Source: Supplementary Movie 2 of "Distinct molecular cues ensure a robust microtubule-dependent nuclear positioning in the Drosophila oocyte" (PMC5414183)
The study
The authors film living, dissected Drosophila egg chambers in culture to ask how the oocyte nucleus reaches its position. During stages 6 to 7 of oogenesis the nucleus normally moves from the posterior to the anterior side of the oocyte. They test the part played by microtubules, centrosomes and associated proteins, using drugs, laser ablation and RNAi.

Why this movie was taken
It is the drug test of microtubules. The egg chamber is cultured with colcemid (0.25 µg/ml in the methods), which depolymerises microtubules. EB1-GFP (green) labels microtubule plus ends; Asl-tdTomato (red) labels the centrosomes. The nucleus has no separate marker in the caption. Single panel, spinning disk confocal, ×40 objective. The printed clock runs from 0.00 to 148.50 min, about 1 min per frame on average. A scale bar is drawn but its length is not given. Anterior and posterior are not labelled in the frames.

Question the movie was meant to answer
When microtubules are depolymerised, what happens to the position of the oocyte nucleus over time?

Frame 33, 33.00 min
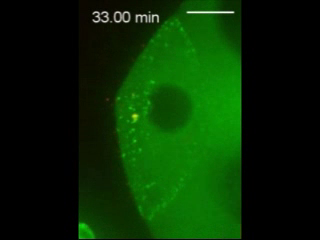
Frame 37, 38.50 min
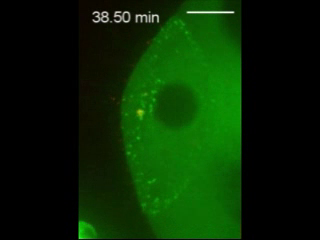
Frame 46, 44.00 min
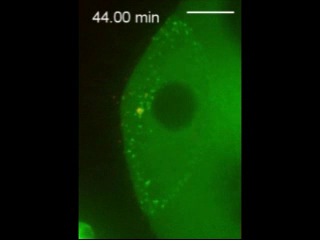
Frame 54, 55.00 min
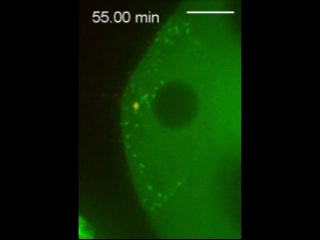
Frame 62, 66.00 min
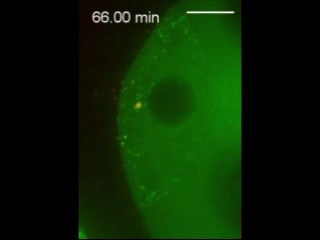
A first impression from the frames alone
A satellite centrosome closes on the main cluster and may merge with it in colcemid. Seen: from 33 to 60.5 min the spacing between the weaker Asl focus and the main focus falls at nearly every step, by eye from a bit over two-fifths to about a quarter of a nuclear diameter. At 66 min the weaker spot is no longer there and the main focus has become elongated. The notes treat these as separate back-and-forth moves, but the separation between the two foci shows a steady trend. Inference: residual microtubules with motors, or microtubule-independent cohesion, may still gather centrosomes after the drug has thinned the network. Alternatives are loss of the satellite from focus, or that it is the faint spot seen nearer the cortex at 66 min.

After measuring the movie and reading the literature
Small centrosome nears main cluster, then parts
In one fly oocyte treated with a microtubule-breaking drug, the gap between a small centrosome spot and the main cluster shrank for about 40 minutes, but at the next image a matching spot lay twice as far away and a separate spot remained later, so the suggested merger is not supported.

Spot identity between 60.5 and 66 min, the third dimension and repeats could not be tested: this is one pair of foci in one oocyte, imaged in one plane about every 5.5 min.

The oocyte carries one bright centrosome cluster and one much fainter companion between the nucleus and the posterior cortex. The first reader saw the companion approach in colcemid, then vanish at 66 min as the cluster lengthened, and wondered whether they merged.

The approach is in the pixels. Spacing falls in 7 of 7 steps, from 25.5 px at 22 min to 11.7 px at 60.5 min, about 0.57 to 0.26 nuclear diameters. The companion is a true Asl spot, its red-to-green ratio usually twice that of EB1 spots. Relative to the nucleus it hardly moves from 38.5 to 60.5 min; the cluster moves toward it.

The ending is not as described. At 66 min a faint Asl-positive spot lies 23.8 px from the cluster. Its flux (379 against 395) and colour (1.10 against 1.08) match the companion's, no comparable spot was there in three earlier images, and the old site is empty. The upper and lower posterior regions barely shift, so frame drift is not the cause. Most later images show a separate spot, 15-26 px away. The simplest inference is that the two parted.

Some measurements point the other way. Cluster flux rises by 548 at 66 min, more than the companion's 395, and its aspect ratio rises from 1.20 to 1.38. But a simulated merger adds at most 343 and reaches only 1.24; the gain is lost by 71.5-77 min, and flux noise is as large as the expected gain. The jump is the companion's largest, and the nucleus blurs at 66-71.5 min, so a swap of spots remains possible.

A directed approach is not shown: shuffled steps give a run of seven or more falls in 9% of trials and a run falling as far in 29%. Residual microtubules are possible, since EB1 spots persist, but no cause was tested. No other listed caption pairs colcemid with Asl; in untreated Movie 14 foci gather and spread by eye.

The paper uses this movie only for failed nuclear migration. It reports coalescence without drug; Supplementary Fig. 2M shows two separate Asl foci in colcemid, and Fig. 5 has no Asl. The nearest outside report is that colcemid does not stop centrosome migration into the oocyte (PMC8241486). What is left as new is a spacing change in one pair, of low interest.

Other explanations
1. True merger, with another centrosome coming into view at 66 min: about 10%. For: flux +548 and elongation at 66 min, focus change. Against: the gain exceeds what the satellite could add and is lost by 71.5-77 min; elongation exceeds the simulated merger; needs a newcomer of matching flux and colour.
2. Satellite left the plane unmerged and another centrosome came into view: about 15%. For: nuclear blur at 66-71.5 min. Against: after focus returns at 77 min the old site is still empty.
(These two and the main reading sum to 100%.) The next two concern the approach, not the merger:
3. Approach is only projection or tilt of a constant 3D spacing: about 35%. For: single plane; both foci jump oppositely as focus changes. Against: nuclear edge width steady at 2.3-2.6 in the good fits during the approach.
4. Residual microtubules with motors drew the foci together before 60.5 min: about 20%. For: EB1 spots persist between foci and nucleus. Against: reversal; no motor test.
5. Satellite is an EB1 spot bleeding into red: under 5%; R/G usually twice that of EB1-only spots.

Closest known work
Nearest: PMC8241486 (passages opened): colcemid did not affect centrosome migration into the oocyte, in line with earlier work it cites. Same: centrosome movement despite colcemid in Drosophila oogenesis. Differs: earlier stages, transport between cells, fed flies.
PMC5414183 (source; passages and figures opened): coalescence and scattering without drug; two separate Asl foci in colcemid (Supp. Fig. 2M). Differs: no pair dynamics in drug.
PMC10814754 (review, passages opened): stage 5-6 clustering needs Kinesin-1 and reduced centrosome activity. No pair tracking in drug in the passages read.
PMC4441491 (passages opened): in human RPE1 cells linker and microtubules hold centrosomes together; nocodazole increases spacing of unlinked ones.
PMC5918241 (passages opened): centrosomes split and remerge in interphase human cells.
Left as new: only a description of changing projected spacing in one pair in one drugged oocyte.

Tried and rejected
Merger by flux gain: tested with an injected merger; expected gain at most 9%, step noise about 10%, so no power. The observed +548 at 66 min favours a gain but is lost by 71.5-77 min. Merger by elongation: not specific, and simulated merger gives at most 1.24. Red bleed of EB1: rejected by R/G. A pre-existing spot explaining the 66 min spot: none of comparable strength in plane at 49.5-60.5 min. Whole-frame drift: upper and lower posterior patches shift about 1 px; the middle patch is dominated by the main focus itself and was not used. Cortex tracking was noisy and was dropped.

